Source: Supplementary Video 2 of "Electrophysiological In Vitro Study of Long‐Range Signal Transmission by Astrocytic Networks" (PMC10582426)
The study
The authors build a multi-electrode array (MEA) device that keeps groups of neurons physically apart, joined only by a 3D gel of astrocytes, to ask whether astrocyte networks can carry signals between them.

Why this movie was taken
It tests how astrocytes alone, without neurons, behave under the electrical stimulus used in the device. Primary rat cortical astrocytes were grown in 2D on an MEA for 5 days and loaded with Fluo-4 (greyscale, brighter when cytoplasmic calcium rises). The stimulus is a theta-burst of charge-balanced biphasic current: five pulses at 100 Hz, repeated 10 times at 200 ms intervals, about 2 s in all. Single panel, spinning disk confocal, acquired at 5 Hz (0.2 s per image); no clock or scale bar is visible. The black discs and bars match the array's electrodes and their tracks (stated electrode diameter 100 µm, spacing 500 µm) but are not labelled. Which electrodes were active, and the frame at which stimulation starts, are not stated.

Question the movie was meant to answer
Does astrocyte calcium change with direct electrical stimulation, and if so where, when and for how long?

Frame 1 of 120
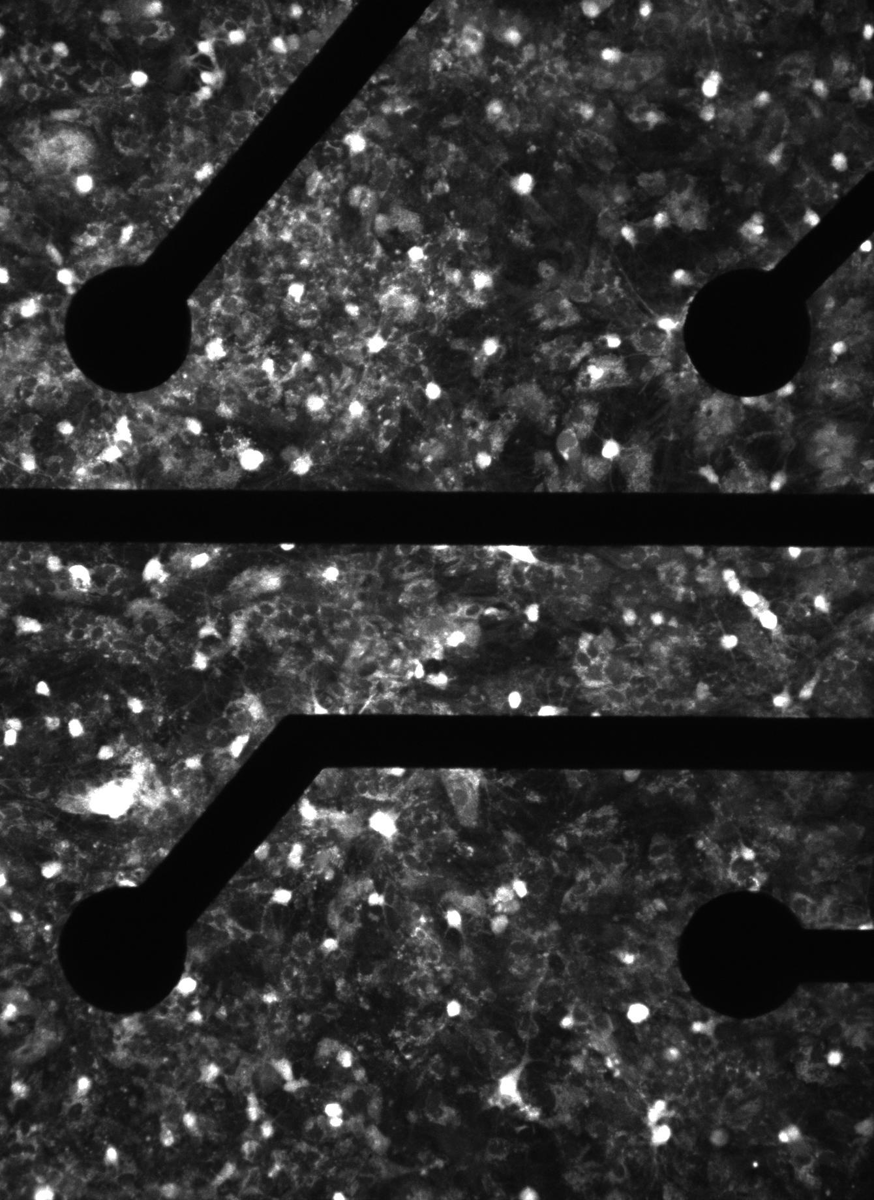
Cortical astrocytes form a near-continuous sheet over the array, and the experiment asks whether a theta-burst can raise calcium in this sheet without neurons to drive it. Astrocytes do not normally fire action potentials. In other preparations their calcium signals come largely from ER stores opened through IP3 receptors, plus entry across the membrane, and can pass between cells through gap junctions and released ATP. Current from an electrode should affect nearby membranes most, so a direct response would probably begin around an active disc, while relay between cells could carry it farther and more slowly.

The culture now looks dense and uneven: broad, dim cells with fine, mesh-like cytoplasm lie between scattered compact, very bright bodies and a few cells with visible processes. Those bright bodies may hold more calcium, but Fluo-4 is not ratiometric, so rounded, thick, heavily loaded or damaged cells would look the same. The cells right of the upper-left electrode are somewhat brighter than those in the lower field, but no disc has a distinct halo of raised signal. This is probably the baseline, though one frame cannot show whether calcium is steady or already changing, and the opaque electrodes hide any cells directly over them.

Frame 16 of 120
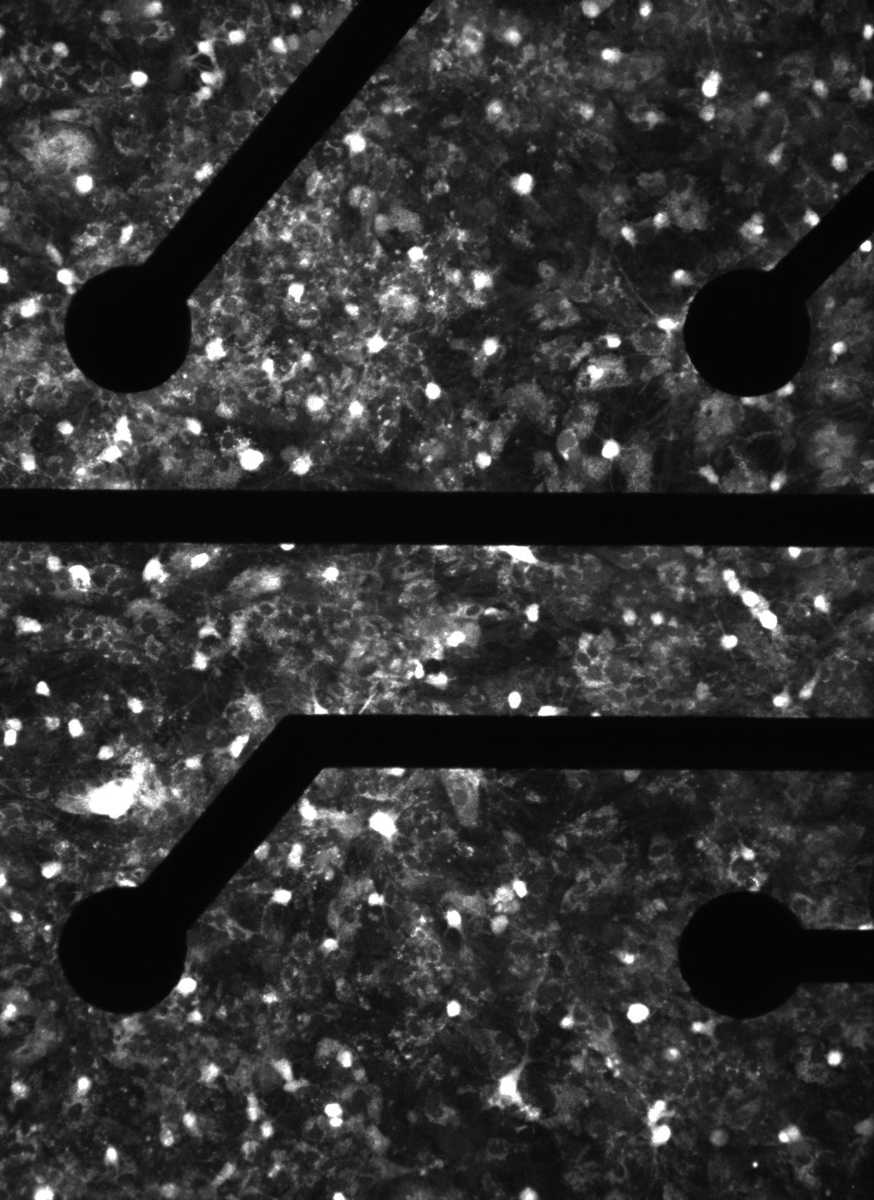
Most of the astrocyte sheet holds its calcium steady over these 3 s, but a few cells are active on their own. A broad cell midway between the two lower electrodes, at the lower margin of the field, raises its Fluo-4 signal by about 30% from 1.6 s, peaks near 2.2 s and is already falling by 3 s. Another, beside the track above the lower-right electrode, starts slightly raised and loses about 15%. Elsewhere the broad cells and compact, bright bodies keep the same signal, and no rise spreads from the edge of any electrode. The brighter patch beside the upper-left electrode is unchanged, so it is a standing difference, probably in cell density, thickness or dye loading.

The active lower cell lies about 300 µm from the nearest disc centre, so this looks like spontaneous signalling, probably ER release followed by pumping, and not a response to current. It shows that the dye can report a modest transient and that the sheet is not silent. The constancy of the bright bodies argues against their being caught mid-transient, although many are saturated and could hide small changes. Because the stimulus time is unknown, the quiet around the electrodes cannot yet count as a failure to respond.

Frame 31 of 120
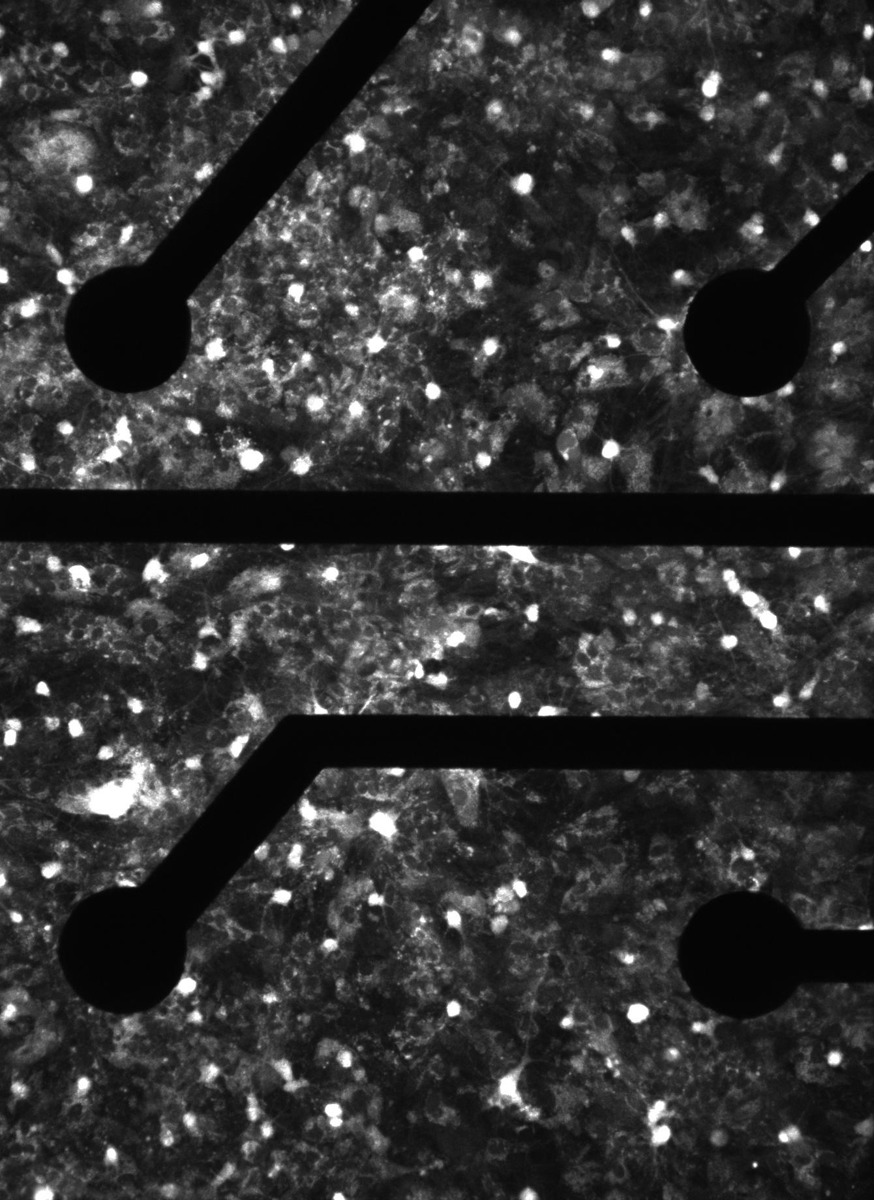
The sheet as a whole still holds calcium near its starting level, now through about 6 s, while its few spontaneously active cells go through their own cycles. The cell between the two lower electrodes returns to baseline by about 4.4 s, so its whole transient lasted roughly 3 s. The cell beside the track above the lower-right electrode brightens by about 12%, peaks near 3.5 s and has faded again by about 4.6 s. Cells bordering the four electrodes keep their earlier levels, and the dense patch beside the upper-left electrode does not change.

These transients are small, solitary and unsynchronized, which fits occasional spontaneous release and pumped recovery in single cells. The interval is long enough to contain the whole 2 s burst, but nothing shows whether it did. If current had already opened a strong calcium entry path in the membrane, cells at an active electrode would probably have brightened within a few images. The quiet there therefore fits a burst not yet delivered, or one whose effect is weak or still building through slower IP3-dependent store release.

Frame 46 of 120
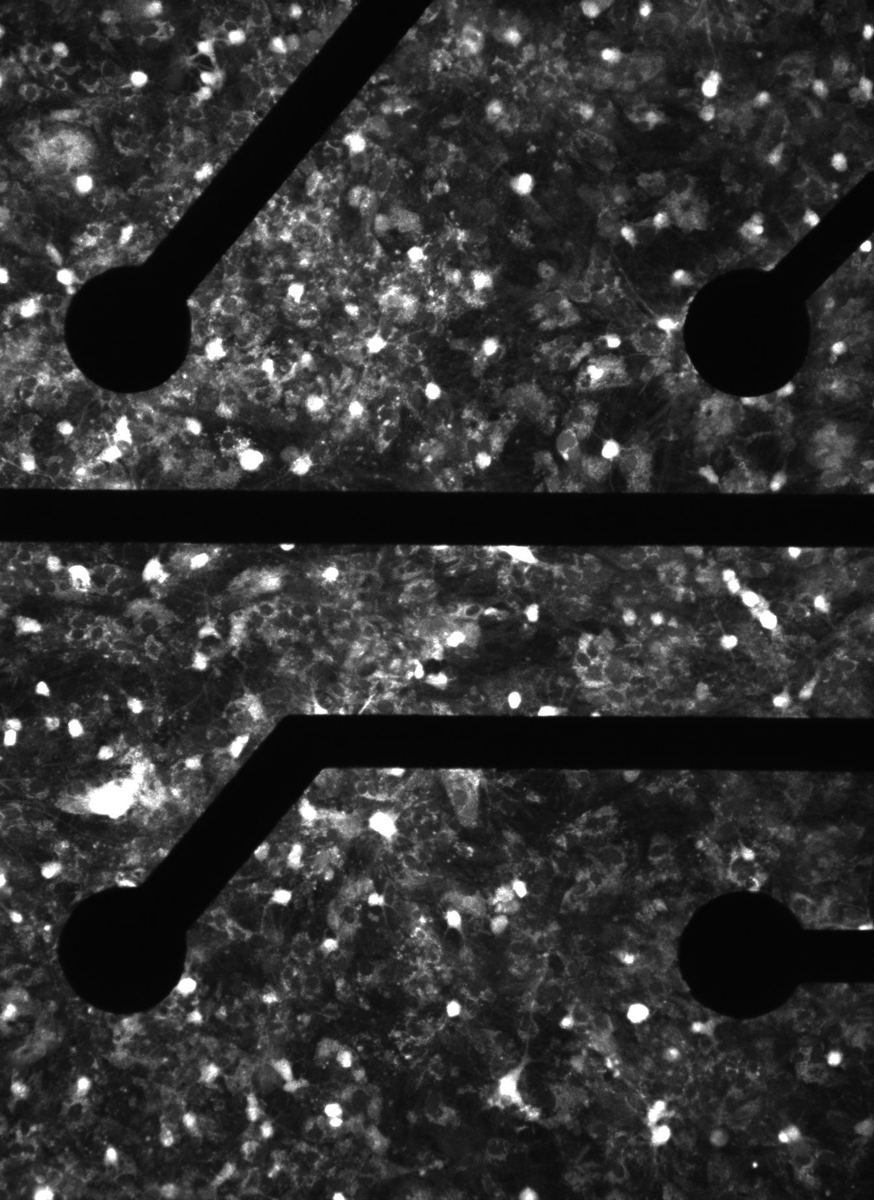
The astrocyte sheet is still at its resting calcium level 9 s into the recording, and this is the quietest stretch so far. Between 6 and 9 s the cells bordering all four electrodes stay flat, no front of brighter cells leaves any disc, and the dense patch beside the upper-left electrode neither brightens nor dims. The only change is a slight rise, from about 8.6 s, in the occasionally active cell beside the track above the lower-right electrode. The lack of dimming elsewhere means bleaching is negligible over this time.

The longer quiet sharpens the earlier reading. In other astrocyte cultures, IP3-driven store release usually shows within seconds of a strong stimulus, so a burst delivered in the first few seconds should probably have produced a visible response by now. A burst still to come is one likely explanation, though a subthreshold stimulus, or a response confined to cells hidden over the electrodes, remains possible.

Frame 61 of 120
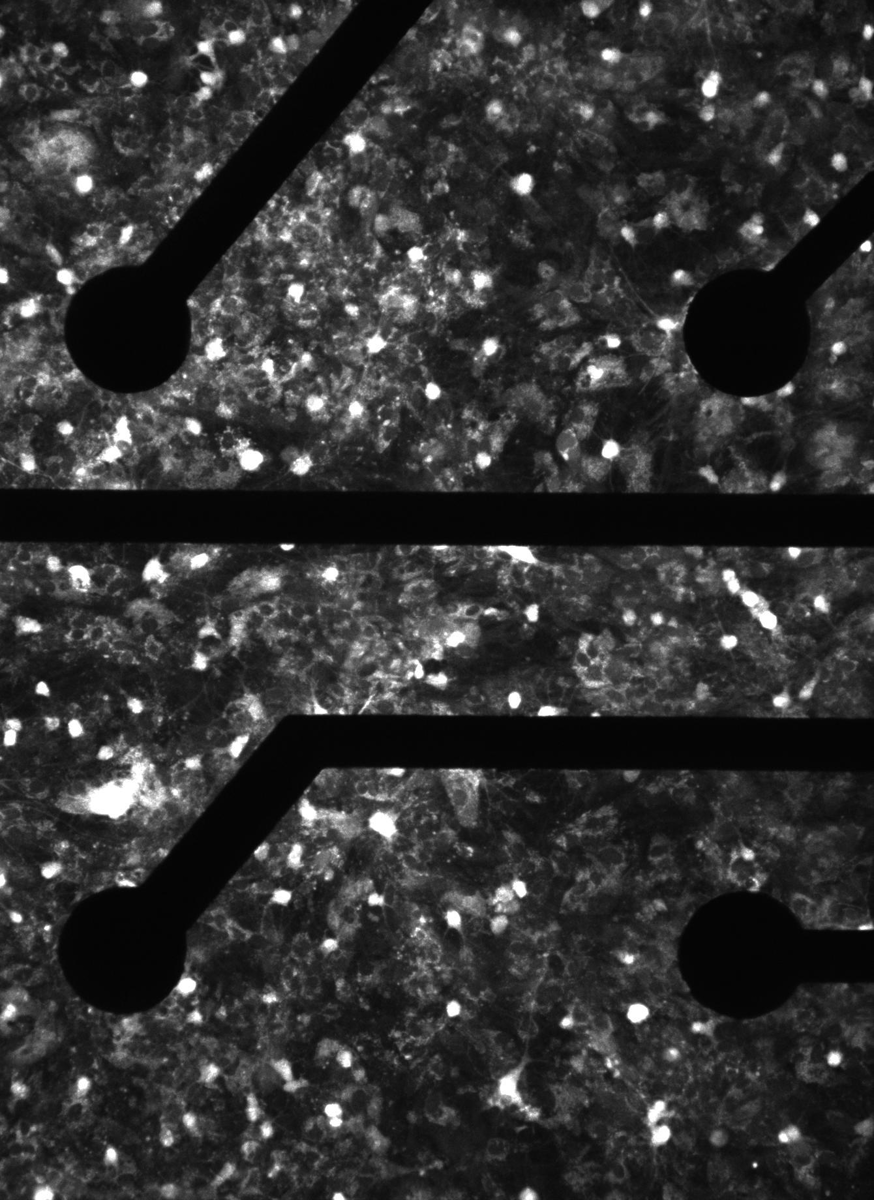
The astrocytes around the electrodes remain at resting calcium through 12 s, while one spontaneously active site fires again. Beside the track above the lower-right electrode, Fluo-4 signal continues its small rise, peaks near 10.2 s and falls back by about 11.6 s, without visibly recruiting the surrounding sheet. That site lies about 150 µm from the nearest disc centre and was already fluctuating earlier, so it marks a restless cell or small group and not an active electrode. Cells beside all four discs keep their levels, and no wave crosses the sheet.

The sheet has now been mostly quiet for half the recording, with spontaneous transients that are few, weak and local. In practice this makes a useful baseline: if many cells brighten together later, particularly around one electrode, chance spontaneous activity would be a poor explanation. Quiet alone cannot separate an undelivered stimulus from one too weak to open membrane channels or trigger ER release. A later rise, and where it starts, would help decide between them.

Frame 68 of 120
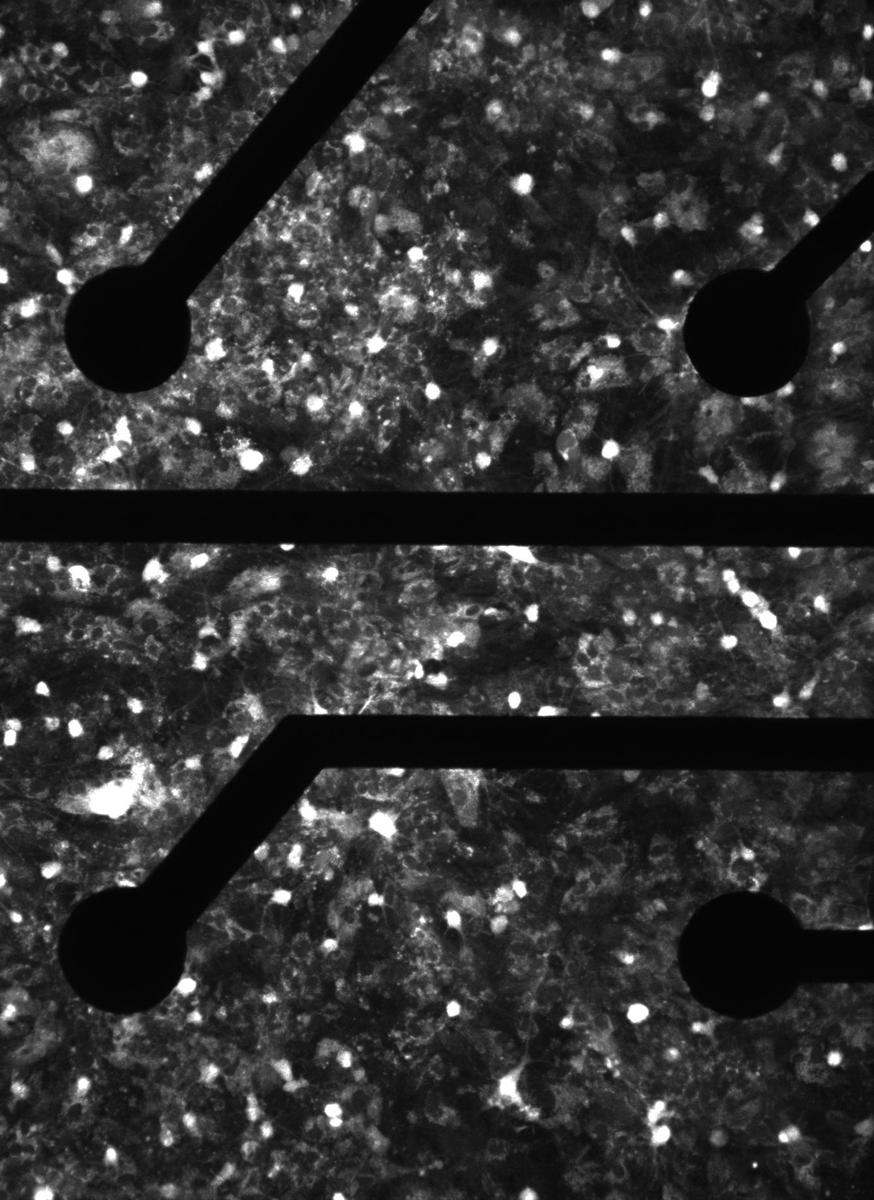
The astrocytes bordering the electrodes are still at resting calcium at 13.4 s. Over the past 1.4 s, cells next to each of the four discs keep their Fluo-4 levels to within about 1%, and the dense patch beside the upper-left electrode holds its cell-by-cell pattern, so there is no sign of a response starting there. The restless site beside the track above the lower-right electrode gives another small rise, about 12%, peaking near 12.7 s and subsiding. Its repeats mark it as spontaneous.

This interval is shorter than the 2 s burst, so it adds little about whether current has been delivered. If a burst had begun within it, the near-electrode cells' lack of brightening would argue against strong, immediate calcium entry across the membrane. It would not exclude slower release from the ER, since IP3 has to build up before its receptors open, a delay that in other astrocyte preparations can last from under a second to several seconds.

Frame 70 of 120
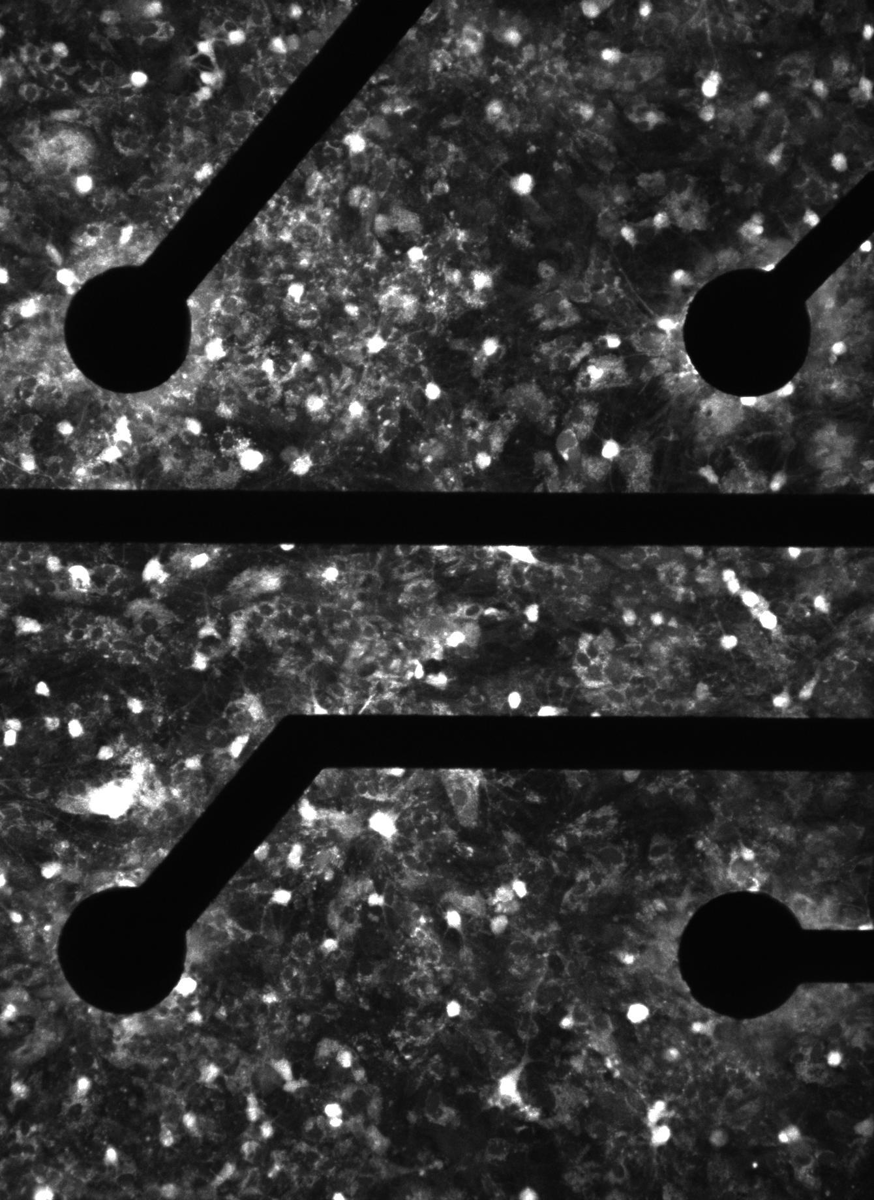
Astrocytes bordering all four electrodes have begun to raise their calcium, the first response centred on the array. The rise appears at 13.6 s at every disc within the same image, and by 13.8 s cells in the first 25 µm or so beyond the rim are about 45–65% above baseline: strongest at the lower-right disc and similar at the other three. Broad, previously dim cells carry most of it. The raised zone reaches roughly 45–70 µm from the rims, slightly wider than one image earlier, while cells midway between electrodes stay at baseline.

Simultaneous onset at four separate sites fits current delivered through all four electrodes, and is too coordinated for chance activity or a wave travelling from one disc to the next. The earlier quiet was therefore probably pre-stimulus baseline, and the 2 s burst may still be running. The quick, local start favours calcium entry where current changes membrane voltage most, through voltage-gated channels or brief membrane permeabilization. Rapid ER release could contribute: other electrically stimulated astrocytes used either entry or stores, depending on the electrode surface (PMC11405283). The widening could be a growing field response or the start of spread.

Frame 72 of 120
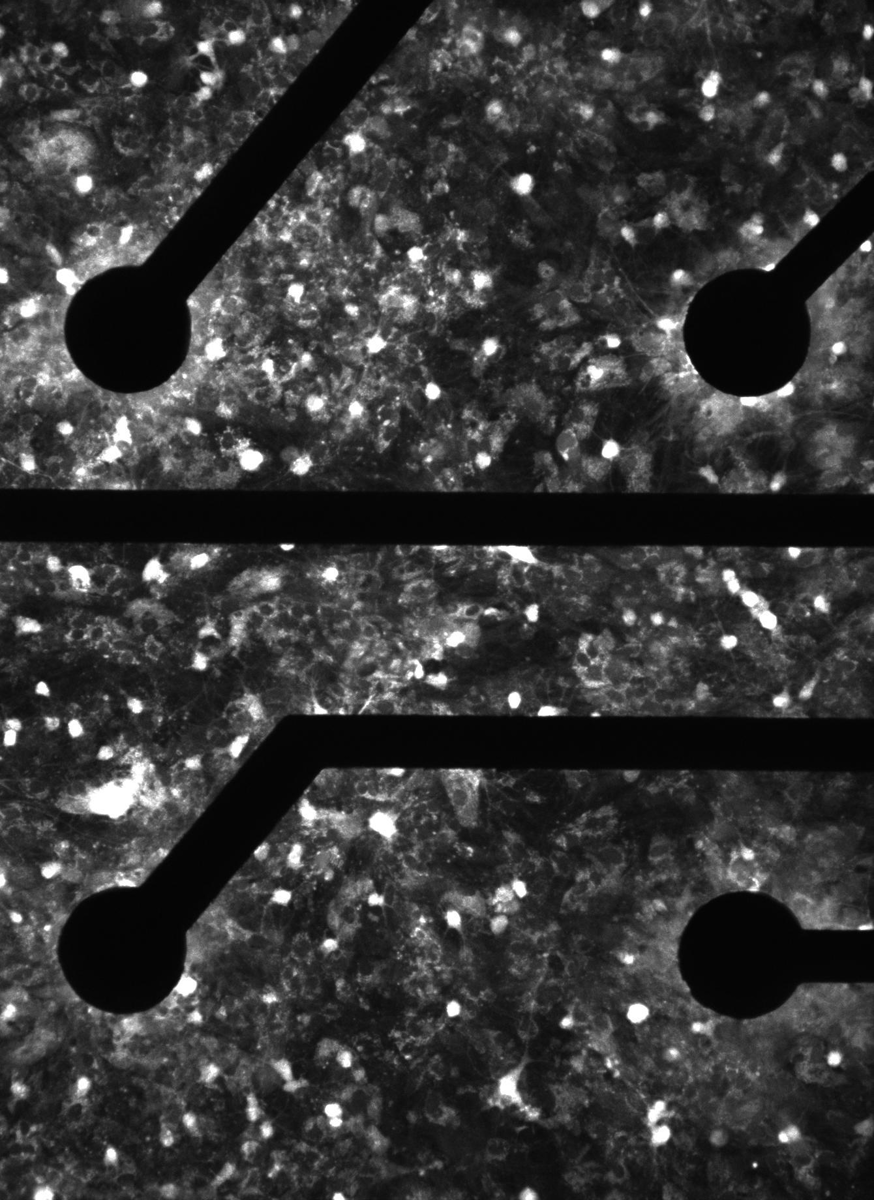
The astrocytes around all four electrodes are gaining calcium, and the response is spreading outward as well as strengthening. By 14.2 s cells at the rims stand about 60–85% above baseline, and the outer edge of the raised zone has advanced another 20–35 µm in 0.4 s, to roughly 70–90 µm beyond the rims. Cells in that outer belt were still at baseline at 13.8 s, so they have joined late. All four zones enlarge similarly, and cells midway between electrodes have not yet changed.

An advance of about 60–80 µm/s is well above the 9–23 µm/s measured for waves in mechanically stimulated astrocyte cultures (PMC5640625). It could be a wave, with each ring of cells recruiting the next, or serial recruitment by the stimulus itself: if the roughly 2 s train is still running, each image spans about one five-pulse group, and cells in the weaker field farther out might need more groups to reach threshold. The delayed start of the outer cells argues against a simple instantaneous copy of the field, but the two cannot be separated here. Membrane entry and ER release amplified by it would also look alike.

